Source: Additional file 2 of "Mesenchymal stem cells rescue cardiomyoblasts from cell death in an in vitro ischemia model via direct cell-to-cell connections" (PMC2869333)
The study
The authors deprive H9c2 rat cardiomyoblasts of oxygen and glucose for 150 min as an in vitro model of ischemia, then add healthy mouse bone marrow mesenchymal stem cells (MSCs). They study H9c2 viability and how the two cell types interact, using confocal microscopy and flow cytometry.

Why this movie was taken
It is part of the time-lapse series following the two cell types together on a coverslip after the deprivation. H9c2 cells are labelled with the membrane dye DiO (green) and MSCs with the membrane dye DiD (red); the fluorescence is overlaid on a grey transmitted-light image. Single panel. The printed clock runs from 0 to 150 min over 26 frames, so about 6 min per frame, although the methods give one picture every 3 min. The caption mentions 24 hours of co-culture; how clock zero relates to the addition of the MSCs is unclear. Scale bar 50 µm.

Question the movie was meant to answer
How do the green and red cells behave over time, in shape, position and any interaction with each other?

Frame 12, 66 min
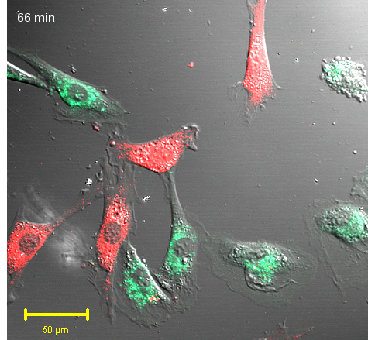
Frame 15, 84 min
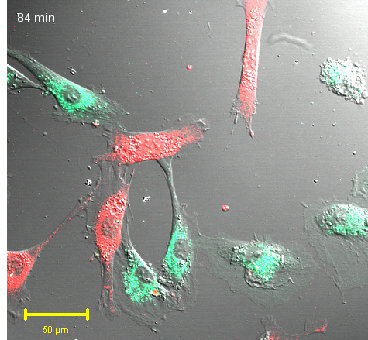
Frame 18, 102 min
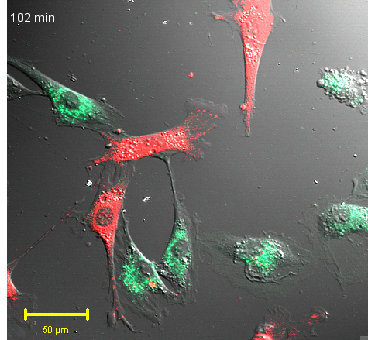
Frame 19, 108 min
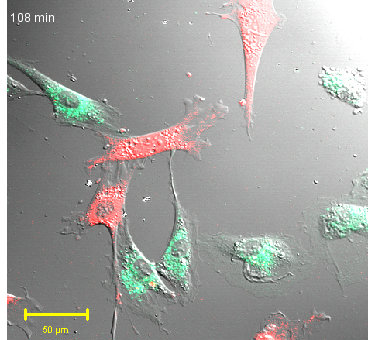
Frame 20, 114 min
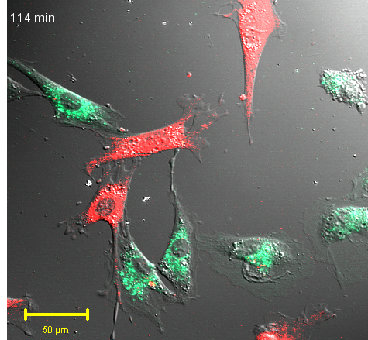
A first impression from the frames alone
H9c2 process is towed out by a departing MSC without breaking, and may still be lengthening at the end. Seen: after the MSC tail retracts, the H9c2 cell keeps a process on the MSC underside for at least 84 min. Measured by eye from the H9c2 nucleus to the process tip, the distance is about 80 µm at 108-120 min. It then rises in every frame to roughly 120 µm at 150 min, a little over 1 µm/min. This suggests fairly steady elongation, whereas my notes described a jump followed by a plateau; the two differ in where the process base is placed. The H9c2 nucleus barely moves while the tip follows the MSC edge. Established: neurons add axon length when pulled (towed growth). Inference: an oxygen/glucose-deprived cardiomyoblast may have the membrane and cytoskeletal reserve to do the same, with the MSC as the tractor. That would be a mechanical effect of MSCs distinct from secretion, fusion or nanotube transfer.

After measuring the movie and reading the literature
Heart-type cell's thread lengthens as stem cell leaves
In one cell pair, a thin thread from a heart-muscle-type cell stays at the edge of a departing stem cell for at least 84 minutes and gets longer, mostly in the last half hour; the paper already pictures this event as nanotube formation, and what drives the lengthening was not tested.

This is one strand in one cell pair, and the experiments that would show who supplies the force (cutting, traction, stopping the MSC) were not done.

Seen: a green cardiomyoblast (H9c2) and a red mesenchymal stem cell (MSC) overlap at the start. As the MSC withdraws its tail, a broad process is left reaching to the MSC's lower edge. From 66 to 150 min its tip lies within 1-5 µm of the red outline in 15 of 15 frames. The field is steady to about a pixel. The strand carries green excess and no red excess, so it belongs at least mainly to the H9c2 cell.

Nucleus-to-tip distance rises from 61 to 75 µm by 120 min, then to 122 µm at 150 min; path length agrees, so slack is not being taken up. Growth has two phases, 0.24 then 1.48 µm/min. The reader's last half hour is right; steady elongation throughout is not.

The fast phase coincides with faster movement of the MSC's lower edge, which fits drawing-out by the departing cell. Several measurements limit that story. The tip travels 20 µm sideways while the MSC body moves about 5 µm, so the contact slides, crawls or is handed on. The strand bends at a fixed spot and nearly all the fast lengthening lies beyond it; adhesion to the glass is likely, and the still nucleus then says little about load. The green cell body shortens rather than stretches in the fast phase. The process narrows overall, though the width measure is noisy, so stretching of existing material may suffice. The tip-edge correlation is not independent, because the tip was picked at the edge.

Autonomous extension remains the main rival. Of two other H9c2 cells measured, one without visible MSC contact grew no process and one elongated without such a tether. No clear repeat appeared in the other movies. Drawing-out by the MSC is the likelier reading, at about 55%.

The paper already displays this event: Figure 4C follows the same strand and calls it nanotube formation, taking about two hours, without a length series or mention of pulling. Bridges left when touching cells move apart are one of two standard routes to nanotubes, and sustained growth under slow pulling is known for filopodia held by beads. What is left is the two-rate kinetics, the shifting contact and the fixed bend. A separate mechanical benefit of MSCs is untested here.

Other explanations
1. Autonomous H9c2 extension, tip crawling along the MSC: about 30%. For: the tip slides relative to the MSC; fan-like ends at 72-102 and 126 min; 1 of 2 other H9c2 cells measured, the upper-left one, elongates without such a tether (aspect 1.9 to 4.2), though it does approach an MSC. Against: the process thins to a thread and its tip never leads the MSC edge; the other H9c2 cell measured, with no visible MSC contact, grows no process (long axis 39 to 30 µm). With 1 cell each way, these comparisons decide nothing.
2. Strand wholly or partly an MSC retraction fibre or mixed bridge: about 10%. For: a thin MSC tail thread lies beside its left edge at 54-60 min; the strand is only faintly and patchily labelled. Against: green excess and no red excess.
3. An open nanotube with continuous cytoplasm: concerns what the strand is, not how it lengthens. Not testable here; no dye was seen passing along it.
4. Drift, focus or clock artefact: below 2% (the authors' stills agree).
The remainder is a mixture of these.

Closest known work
Nearest: PMC2869333 (source, opened): the same event, pictured as nanotube formation; no towing or kinetics.
PMC13237313 (opened): review; one of two standard routes is that touching cells migrate apart and leave bridges that become nanotubes (SH-SY5Y as example), and stress induces them. Same in outline; differs in cell type, and no anchored bend or rate in the passages read.
PMC6689027 (opened): pulling filopodium tips with fibronectin-coated beads at 10-20 nm/s gives sustained growth dependent on myosin IIA and formin, or a membrane tether without F-actin. The fast rate here, 1.48 µm/min (about 25 nm/s), is of the same order. Differs: bead not cell, HeLa filopodia, minutes.
PMC7278958 (opened): cites Han 2016, MSC-to-H9c2 mitochondrial transfer through nanotubes; no formation mechanics in the passages read.
PMC6627088 (opened): review of nanotube inception; nothing on dislodgement in the passages found.
PMC5833423, PMC4547500, PMC7780124: abstracts only.
Left as new: the two-rate kinetics, the contact shifting along the MSC edge and the fixed bend, in one strand.

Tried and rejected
Stage drift. Straightening of slack: traced length and straight distance agree within about 6%. Steady single rate, and jump then plateau: both rejected by the length series. MSC origin of the whole strand: no red excess. Width as a precise calliper: jumps between about 4 and 7 µm from 108 min on, so only the early fall is used. Edge-tip correlation as proof of towing: not independent. Repeat in movies 3 and 4: none clear. One analysis script failed on a syntax error and was rerun as a check.

